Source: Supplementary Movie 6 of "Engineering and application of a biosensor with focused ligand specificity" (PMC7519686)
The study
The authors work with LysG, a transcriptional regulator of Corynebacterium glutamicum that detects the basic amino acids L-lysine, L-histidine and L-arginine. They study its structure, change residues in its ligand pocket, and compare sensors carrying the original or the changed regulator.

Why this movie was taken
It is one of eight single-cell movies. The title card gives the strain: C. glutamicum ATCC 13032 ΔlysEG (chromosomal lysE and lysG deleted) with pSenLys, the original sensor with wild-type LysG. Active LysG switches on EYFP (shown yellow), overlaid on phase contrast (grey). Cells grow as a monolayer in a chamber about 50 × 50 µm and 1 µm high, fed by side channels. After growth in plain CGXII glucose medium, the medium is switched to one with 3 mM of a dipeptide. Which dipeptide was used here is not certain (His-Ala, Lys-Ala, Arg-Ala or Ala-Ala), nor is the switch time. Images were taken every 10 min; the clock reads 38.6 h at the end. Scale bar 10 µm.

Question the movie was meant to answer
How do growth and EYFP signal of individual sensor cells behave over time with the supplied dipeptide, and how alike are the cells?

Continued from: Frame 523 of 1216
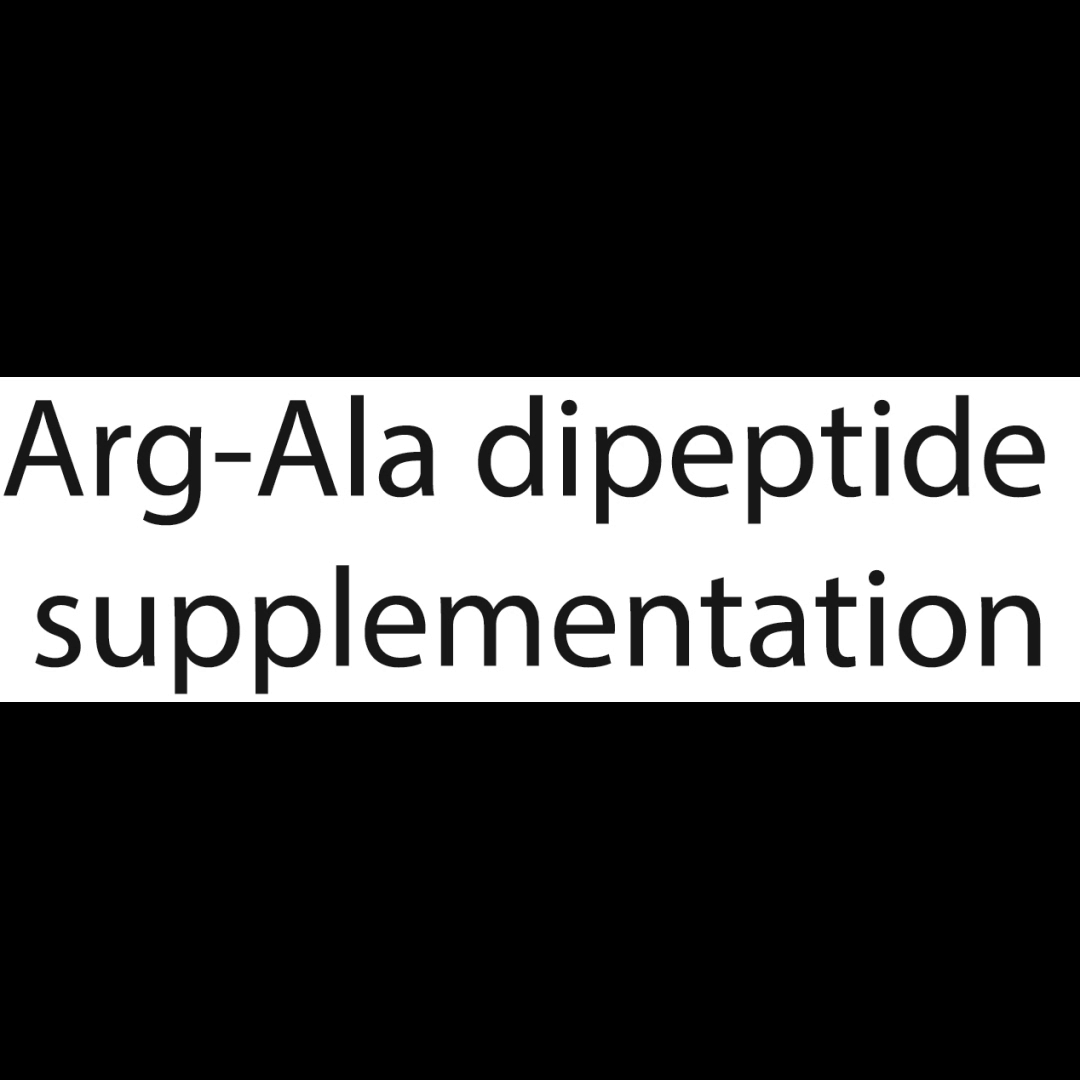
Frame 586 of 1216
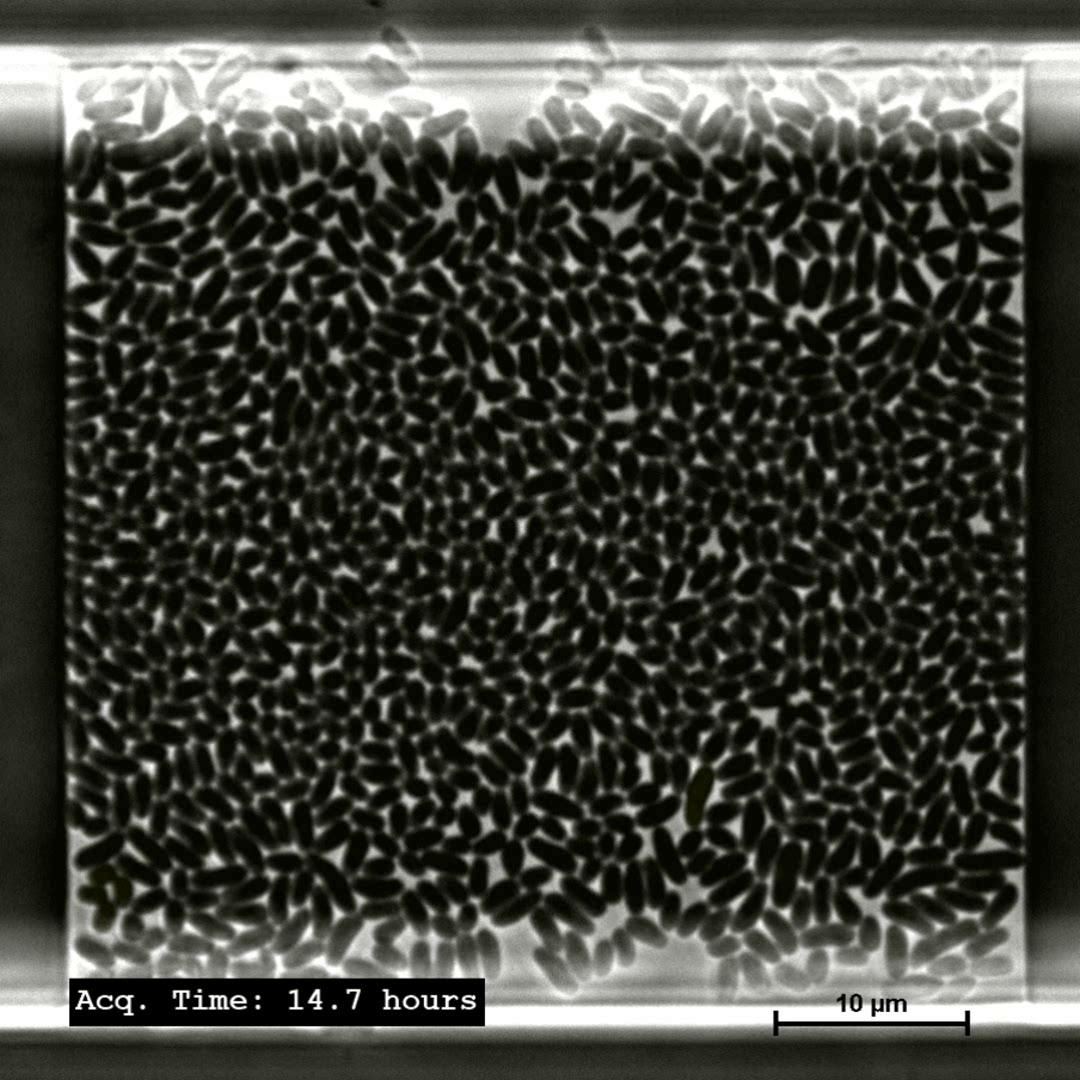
The population has not yet responded to Arg-Ala. The clock still reads 14.7 h, so this is the starting state at the switch, not the outcome of an interval. Nearly all the cells, roughly a thousand, remain without visible EYFP, which means LysG is still largely without ligand across the monolayer. The long cell and the small cluster in the corner beside a channel are as faint as before, so they entered this phase already fluorescent and should be left out when judging the response.

The cells do not start alike: rods near both channels are longer and probably growing faster than the short, probably nutrient-limited cells in the middle. A dipeptide should diffuse the roughly 25 µm to the centre within seconds, so distance alone would not delay interior cells by a visible amount. If they lag, the likelier causes are uptake by cells nearer the channels or too little energy and precursor to import Arg-Ala and make EYFP.

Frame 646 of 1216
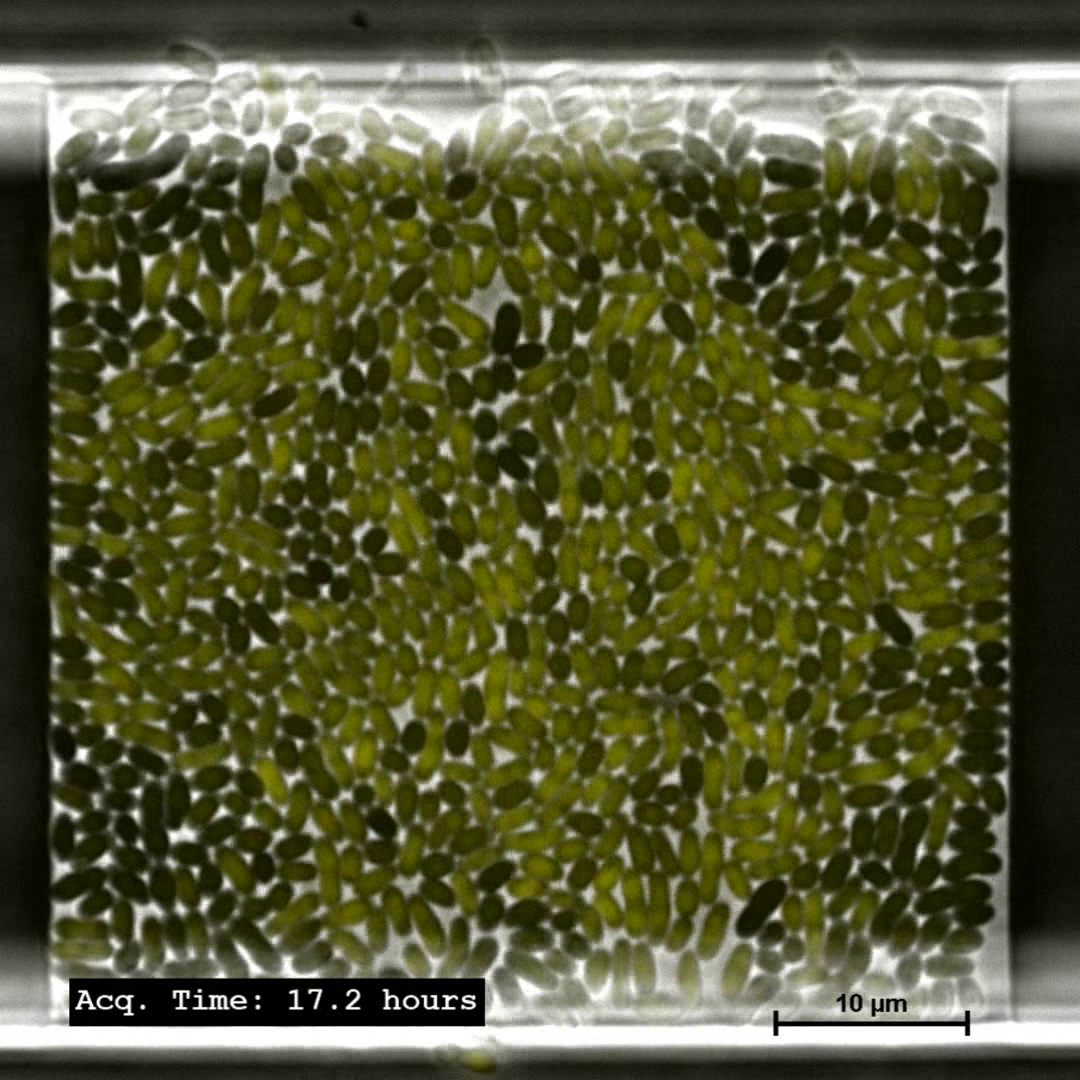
The cells have switched LysG on: arginine released from Arg-Ala is probably accumulating, as LysE cannot export it, and driving *eyfp*. No response shows at 15.2 h, but EYFP is just visible across the monolayer by 15.6 h, at most 0.9 h after the switch, and its median then rises about fourfold by 17.2 h. The delay probably combines peptide uptake, cleavage, arginine build-up, and EYFP synthesis and maturation.

Interior cells respond with the rest rather than lagging, which weakens the idea that cells near the channels take up most of the peptide. Interior cells also become about 40% larger in area while the number of cells falls by about a fifth, so Arg-Ala may be relieving a nutrient shortage, or overloaded cells may be swelling or delaying division.

The response starts fairly evenly, but a few cells lag by 15.9 h. Others, often plumper, rise with their neighbours until about 16.2-16.6 h, then level off at roughly three times baseline while the rest keep brightening. These cells evidently took up some peptide and carry a working sensor, so something later holds back their EYFP. They cluster along the side walls and in patches, suggesting shared ancestry or local conditions.

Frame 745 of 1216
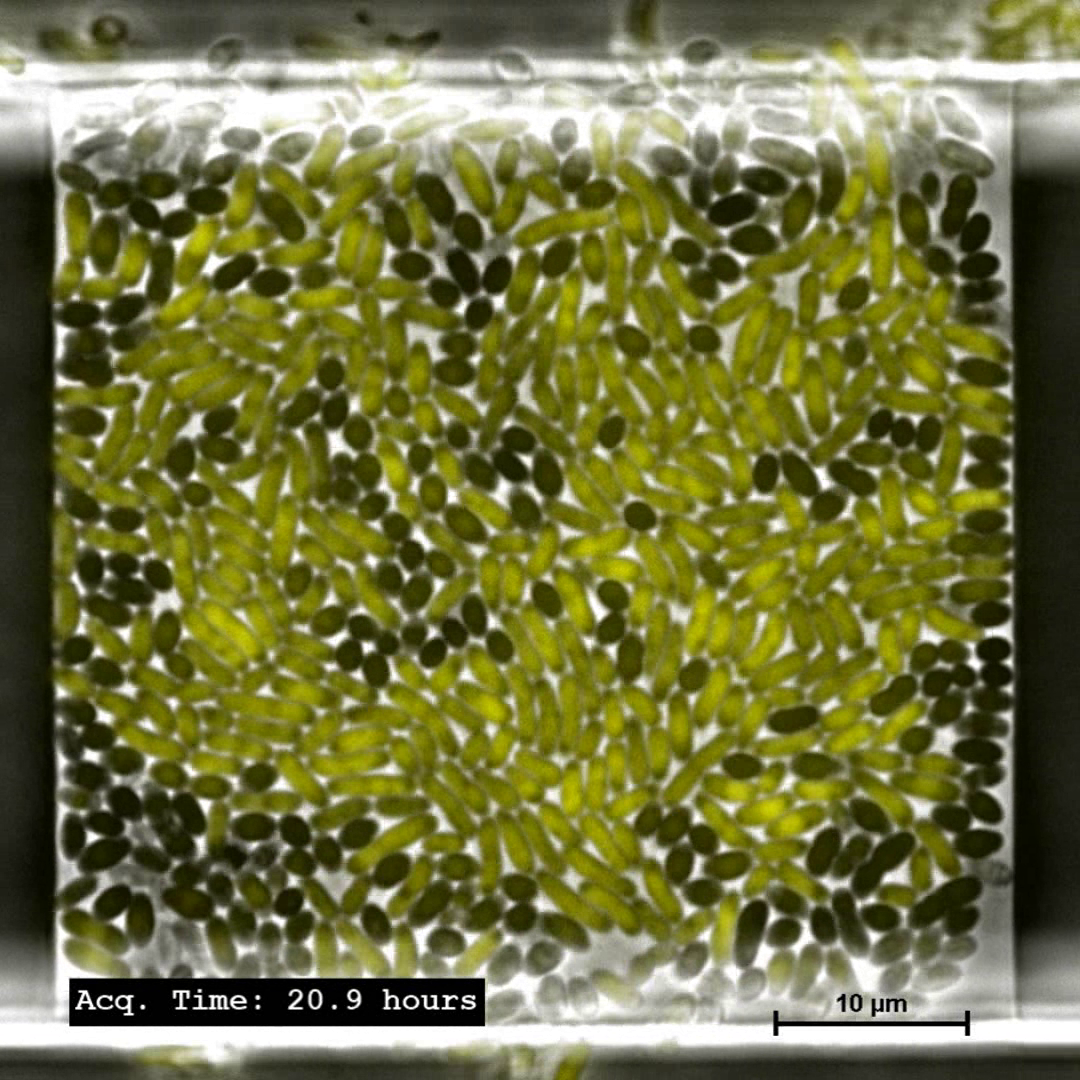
The arginine response has split the population into two states. Most cells are now brighter rods, so LysG is still driving *eyfp* faster than growth dilutes it. A minority, about a quarter of cells by 20.9 h, stay dim, short and plump. Many dim cells can be followed for 3.7 h with little or no division, so they have probably arrested.

An arrested cell barely dilutes a stable protein, and the dim cells' EYFP hardly changes after 17.2 h, so their synthesis has also nearly stopped. They are not simply unresponsive: they began to make EYFP with the others and roughly doubled in area before stalling. Failure to take up Arg-Ala or absence of the plasmid therefore explains them poorly. Growth and translation may have shut down once arginine rose, but EYFP cannot show the cause.

Bright cells are leaving through both channels, so growth continues, while dark interior groups shift only a few micrometres. Interior cell size stays level after its early rise, so the enlargement looks like an adjustment to the new medium, and division of the bright rods now roughly keeps pace with elongation.

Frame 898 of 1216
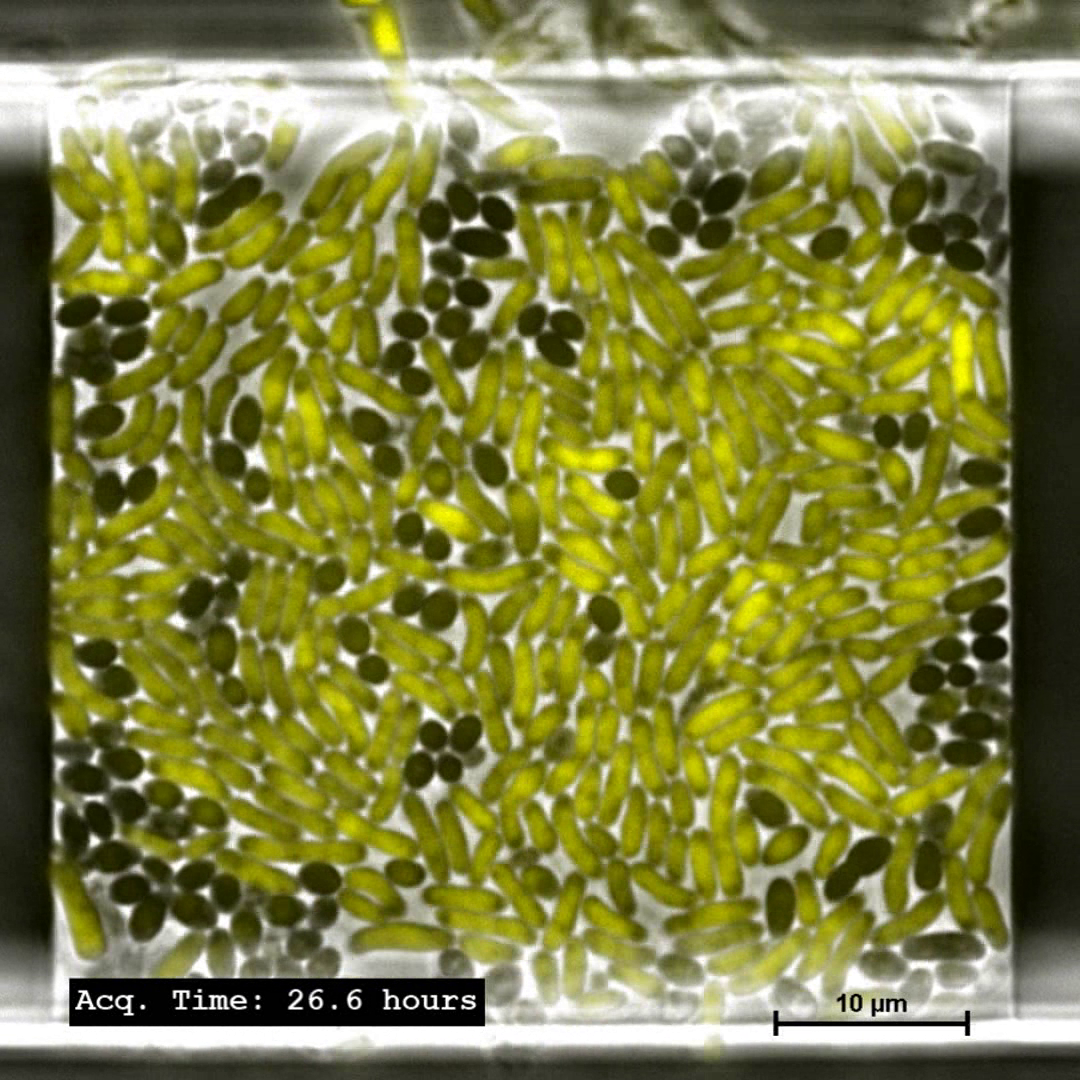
The arginine-responsive cells are taking over because they keep growing, while most dark cells look arrested. The dark share falls from about a quarter to an eighth over 5.7 h, without obvious conversion to bright cells. Growing neighbours probably carry the dark cells out through the channels. Dark groups persist mainly along the side walls and in corners, where outflow is probably weakest, and one group near a channel shifts only a few micrometres without visibly multiplying.

Most bright rods settle near a moderate EYFP level, rising only slightly, which suggests that synthesis nearly balances dilution while arginine keeps LysG active. They are not filaments, so division keeps pace and arginine is not stopping most cells, even without LysE.

A few cells become far brighter than their neighbours. One near a channel elongates, constricts and divides by about 24.2 h, and the sister that stays brightens again, so slow dilution alone does not explain its signal; higher plasmid copy number or more arginine is possible.

The bright state is not always safe. At 25.2 h a thin, kinked dark chain about 7 µm long lies where only fluorescent rods lay 20 min earlier, then fades. One or more cells probably lysed and lost their EYFP.

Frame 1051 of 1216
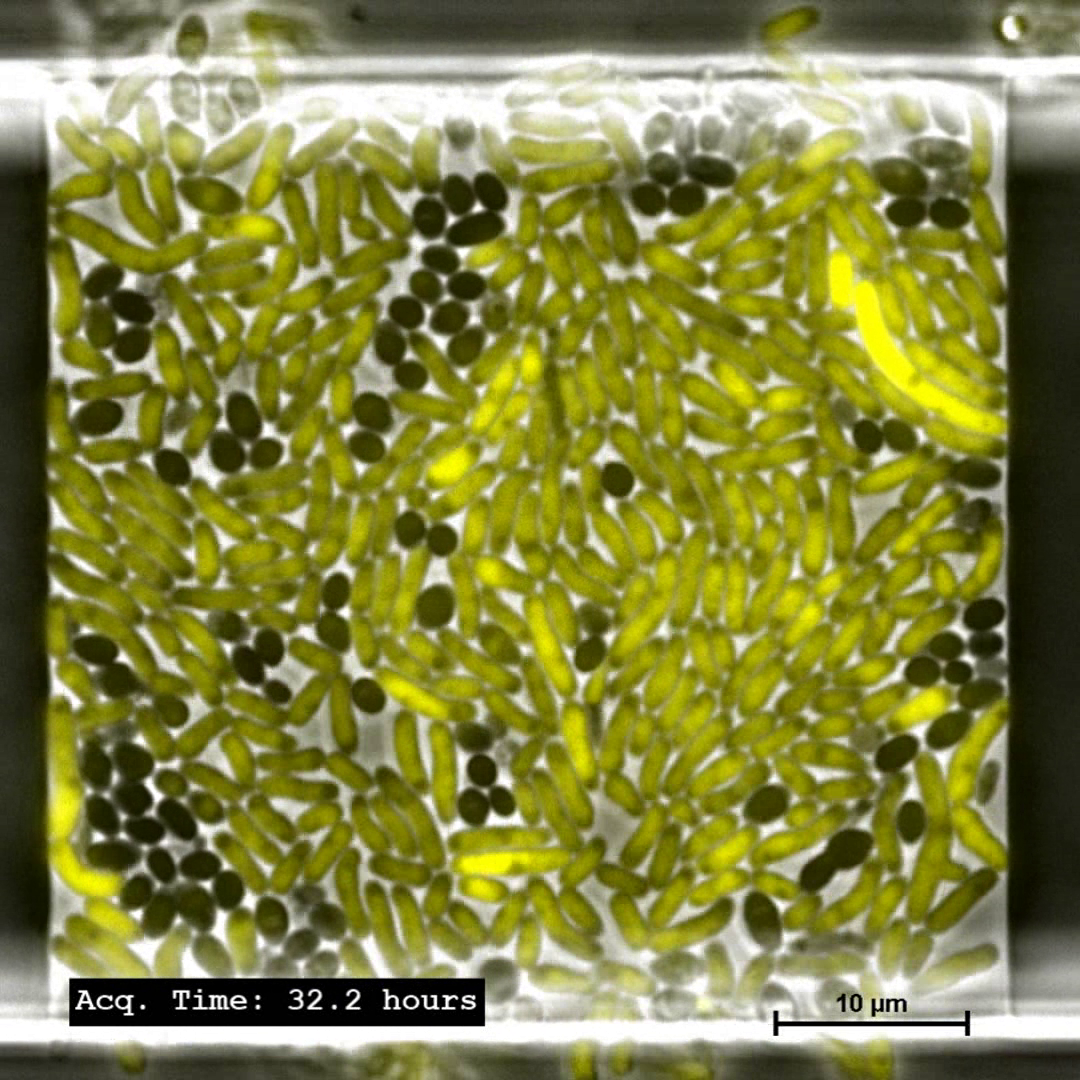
The arginine response has settled into a near steady state in most cells, while a few lineages run away from it. Most rods hold a moderate EYFP level as they turn over, so synthesis and dilution still balance. Beside one side wall, a very bright lineage divides repeatedly, with new sisters apparent by about 27.2, 28.6, 29.9 and 31.2 h, and brightens further. One division every 1.3-1.4 h matches growth before Arg-Ala, so dilution is not slow and EYFP synthesis must be unusually high, from more plasmid or more arginine. The long curved shape it forms is a chain: a notch marks the boundary between two bright cells. By the opposite wall another bright lineage also becomes a chain with notches and steps in brightness, so cells there are probably dividing without separating rather than failing to form septa.

A brighter-than-average interior rod seems to lose its EYFP between 30.2 and 30.6 h, leaving a thin dark chain about 5 µm long, so sudden probable lysis recurs.

Many dark cells neither divide nor light up over 5.6 h, supporting arrest. Weak outflow is not their only anchor: even isolated interior ones barely move as rods shift around them. At about 1.5 µm wide, they are probably wedged in the 1 µm-high chamber.

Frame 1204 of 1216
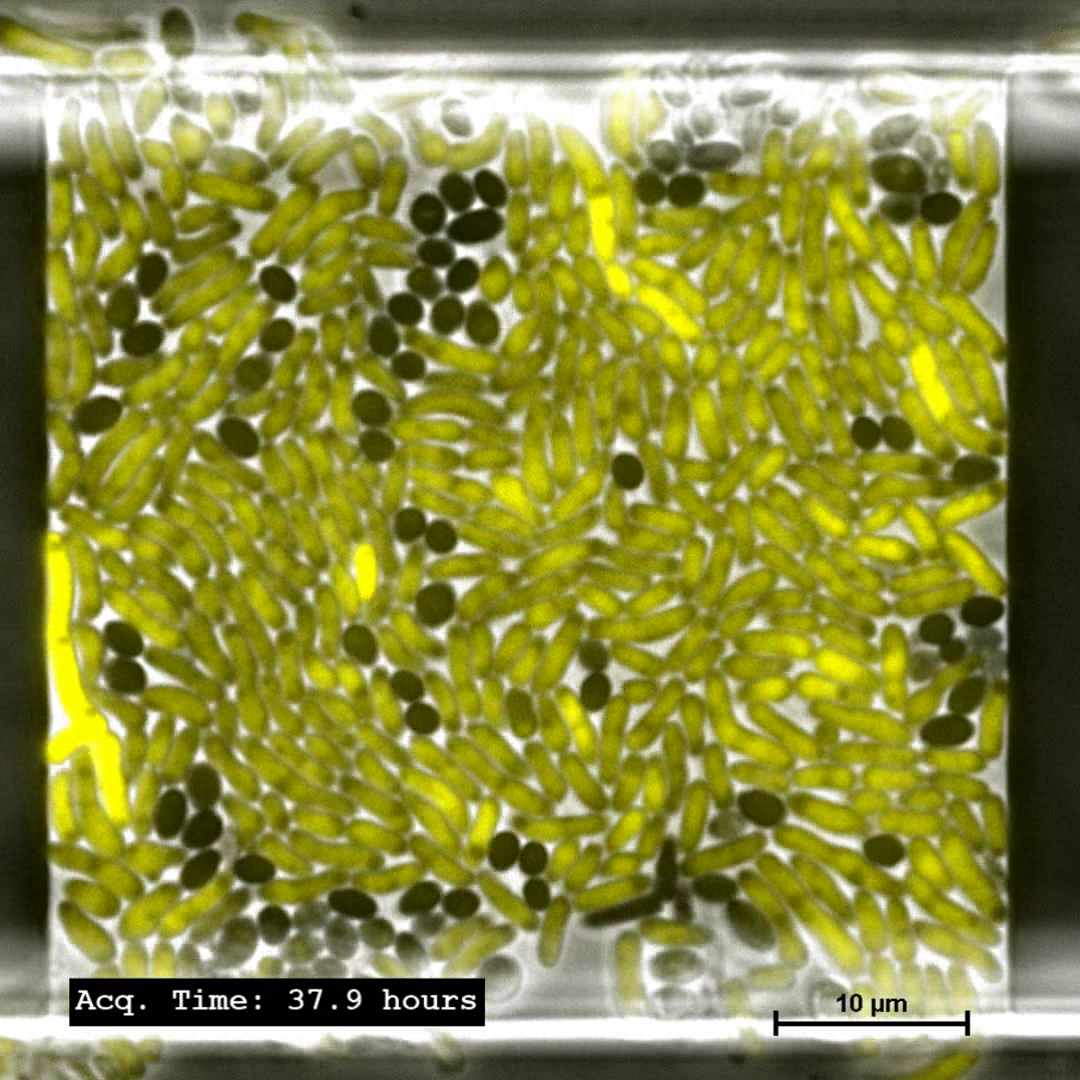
Most cells keep growing and dividing with LysG switched on, 23 h after the change to Arg-Ala, so arginine does not halt this population even without LysE. Their moderate EYFP level holds while packed rods displace much of the large dark cluster by the side wall, some of it toward the channel. Wedging therefore slows the removal of dark cells but does not prevent it. The central cluster barely moves, and no dark cell clearly lights up.

The strongest responders differ in fate. The bright curved chain by one wall turns dark in place between 32.6 and 32.9 h: its outline remains as a thinner dark filament that then shifts and fades. Such sudden loss without movement means that EYFP leaked out, so the cells almost certainly lysed. The bright sister next to it keeps its signal and is carried into the channel. By the opposite wall, the bright lineage becomes a roughly 15 µm branched structure; visible notches favour unseparated sisters over one cell with an extra growing pole. An interior cell instead brightens from about 34.9 h while staying short and undivided, probably making EYFP with little dilution. High EYFP thus need not mean an elongated form.

